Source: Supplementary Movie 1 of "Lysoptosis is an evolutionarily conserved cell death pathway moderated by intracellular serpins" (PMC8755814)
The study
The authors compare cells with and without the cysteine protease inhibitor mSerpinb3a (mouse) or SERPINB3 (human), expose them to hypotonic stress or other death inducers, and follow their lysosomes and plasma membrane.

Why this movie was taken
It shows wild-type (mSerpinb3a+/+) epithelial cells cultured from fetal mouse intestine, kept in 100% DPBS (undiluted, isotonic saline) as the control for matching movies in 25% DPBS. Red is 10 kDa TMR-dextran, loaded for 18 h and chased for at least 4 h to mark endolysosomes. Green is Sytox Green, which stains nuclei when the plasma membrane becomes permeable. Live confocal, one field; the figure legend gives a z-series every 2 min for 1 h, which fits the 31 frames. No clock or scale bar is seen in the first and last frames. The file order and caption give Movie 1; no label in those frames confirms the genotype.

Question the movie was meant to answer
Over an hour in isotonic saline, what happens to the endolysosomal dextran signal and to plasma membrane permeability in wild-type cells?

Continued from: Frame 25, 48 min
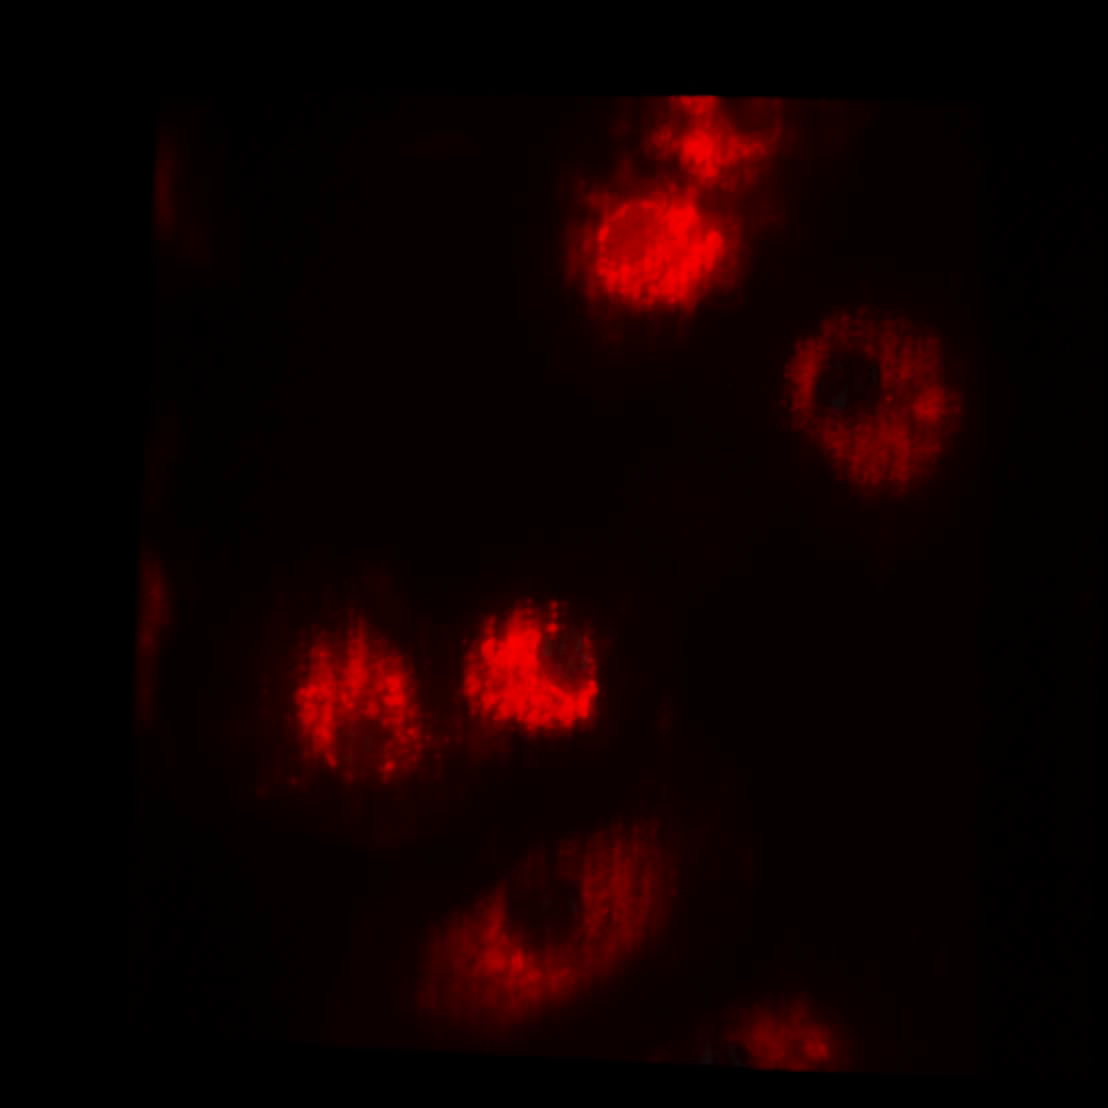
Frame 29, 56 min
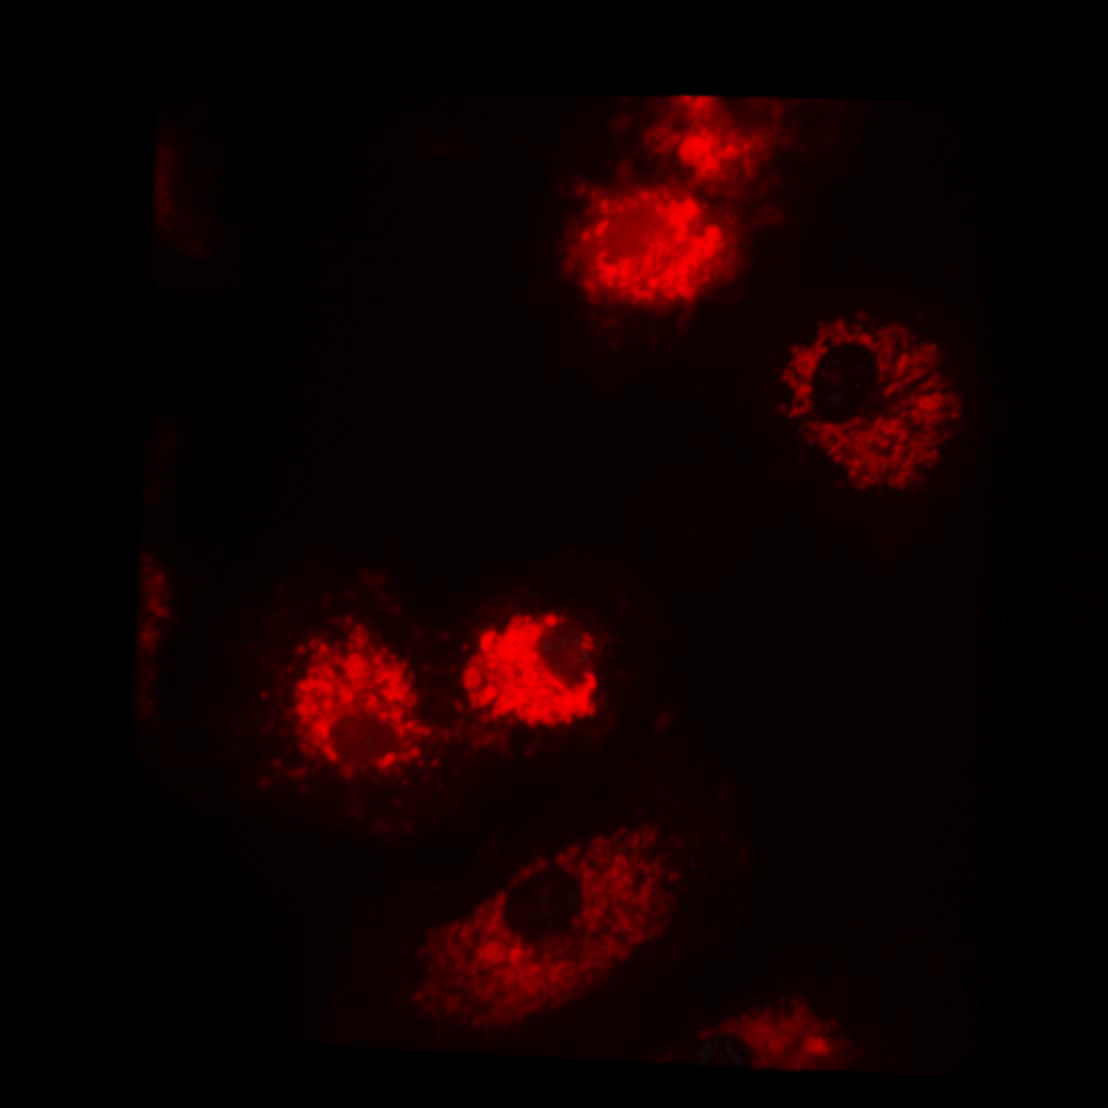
Dextran signal in the two central nuclei rises further, so these cells are probably still leaking from some of their endolysosomes at 56 minutes. Granules are distinct again in every well-resolved cell from 50 minutes onward, and in those sharp views both central nuclei brighten steadily into even, sharply bounded pools. The upper nucleus dims slightly, perhaps through dye bleaching, some loss of dextran or focus; its diffuse signal remains strong. A ruptured plasma membrane should have let that free dextran escape, so its retention, with no clear Sytox Green staining, argues that the surface membrane is intact.

The right-hand cell's nucleus stays dark, and its strands still point outward from the nuclear region, probably along microtubules; the elongated cell keeps its paired large granules and a nearly dark nucleus. Lysosomes can therefore hold their dextran under these same conditions. In other cells, amino-acid starvation draws lysosomes toward the nucleus, as seen after five hours (PMC12849086); no general inward shift appears here, but the hour may be too short. Faint Sytox Green traces, including one in the cell at the bottom edge, remain far below nuclear staining.

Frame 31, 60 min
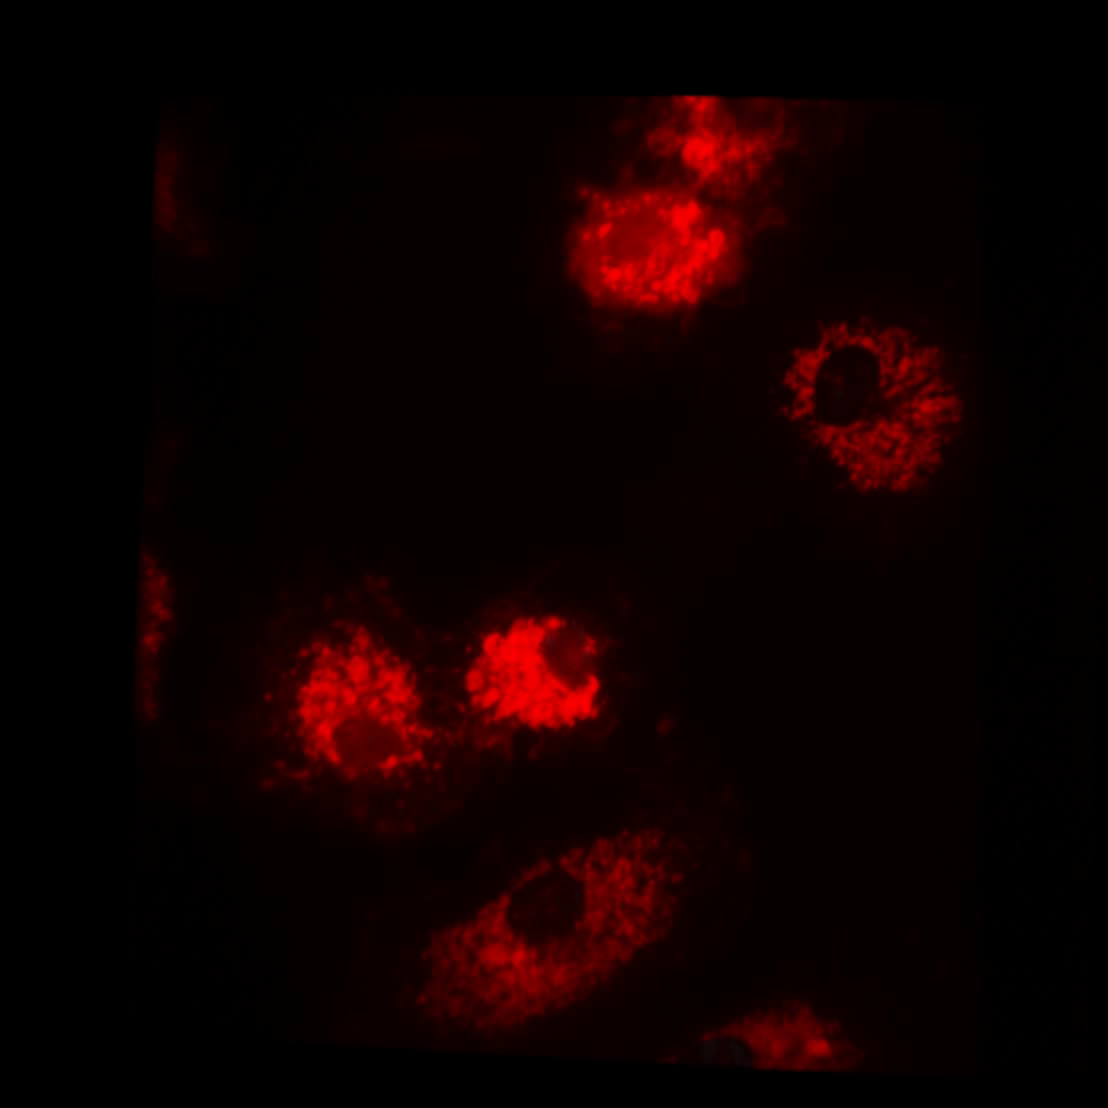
The cells finish the hour with their plasma membranes excluding Sytox Green, but three have gained a diffuse dextran pool that points to partial lysosomal leakage. The two central nuclei still creep upward and end more than four times as bright as at 0 minutes; the upper nucleus, after its earlier plateau, is still almost five times its starting level. The right-hand nucleus is nearly unchanged and the elongated cell's only slightly hazier. Granules and short strands largely keep their places: the bright central cell retains its lobe, the elongated cell its paired large granules, and the right-hand cell its outward-pointing strands. Leakage has therefore been slow and incomplete rather than a wholesale rupture. The upper cell's softer cytoplasm at 60 fits that mixing, with a small focus change possible.

The faint Sytox Green traces never become nuclear staining, so an hour in DPBS, with handling and imaging, causes no visible lytic death here. Low-level lysosomal leakage can be compatible with survival, because cytosolic inhibitors restrain escaped cathepsins and membranes can be repaired (PMC8972055). Whether mSerpinb3a does so here can only be judged against the knockout and hypotonic movies.

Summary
These wild-type intestinal cells concentrate endocytosed dextran in endolysosomes, while the plasma membrane excludes Sytox Green. The surface barrier holds for the hour, but the lysosomal one gives way slowly and partly in some cells. Dextran signal fills the upper cell's nucleus first, rising from the opening minutes to a plateau near 40 min, almost six times its start, with a slight later dip. The two central nuclei follow, the bright one faintly by 16 min and the left one from about 20 min, and both are still rising at 60 min, at more than four times their start. The right-hand nucleus stays dark and the elongated cell's gains only a little. Many granules persist throughout, but they stand out less in the three changing cells. Shared blurring, as at 12, 24, 40 and 48 min, is an imaging effect and does not explain the rise, which is clear in sharp views.

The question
The movie answers the plasma membrane part clearly for this field: no nucleus shows Sytox Green staining between 0 and 60 min. In the paper's hypotonic movies, by contrast, permeabilized nuclei stain intensely.

For the lysosomes, most dextran remains granular in every well-resolved cell, so there is no wholesale rupture. Yet three of five well-resolved nuclei fill with even, sharply bounded dextran signal, staggered in time, while two neighbours barely change. Slow, partial leakage is the likeliest reading, because a focus drift should affect the neighbours and out-of-focus light should not stop at the nuclear edge. Changes in cell height are not excluded. The matching knockout movie in isotonic saline shows a similar rise, without Sytox Green staining, so this change needs neither hypotonic stress nor loss of mSerpinb3a. One field of few cells gives no reliable rate and cannot test the inhibitor's role.

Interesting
1. Nuclear dextran rises mainly in the most brightly loaded cells, and those cells also brighten overall, by about a third to nearly twofold, while the right-hand cell hardly changes. Release of self-quenched dye could explain both. I am confident of the rise, fairly confident of leakage, and unsure of its cause: light-driven damage to dye-rich lysosomes and starvation stress are both possible. Lower light dose, lighter loading, dextrans too large for nuclear pores (above about 20–40 kDa, PMC3814595) and galectin-3 recruitment would test it.

2. Leakage without visible death is what an effective cytosolic cathepsin inhibitor would allow, and low-level lysosomal permeabilization can be compatible with survival (PMC8972055). But the isotonic knockout cells also survive their hour, so protection by mSerpinb3a is not shown here. Cathepsin activity in the cytosol, followed for longer in both genotypes, would test it.

3. The right-hand cell's endolysosomes form strands pointing outward from the nuclear region, clear from about 28 min to 60 min. They could be tubules or granules lined up along microtubules. Faster imaging with labelled tubulin, with and without nocodazole, would distinguish these.

4. The faint Sytox Green traces are probably not dye uptake. They appear about equally in a channel Sytox Green does not use, and those in the central nuclei fade late as dextran signal rises. Only the bottom-edge cell's trace grows steadily, and it stays tiny. Background or autofluorescence is likelier; unstained cells and a permeabilized positive control would help.

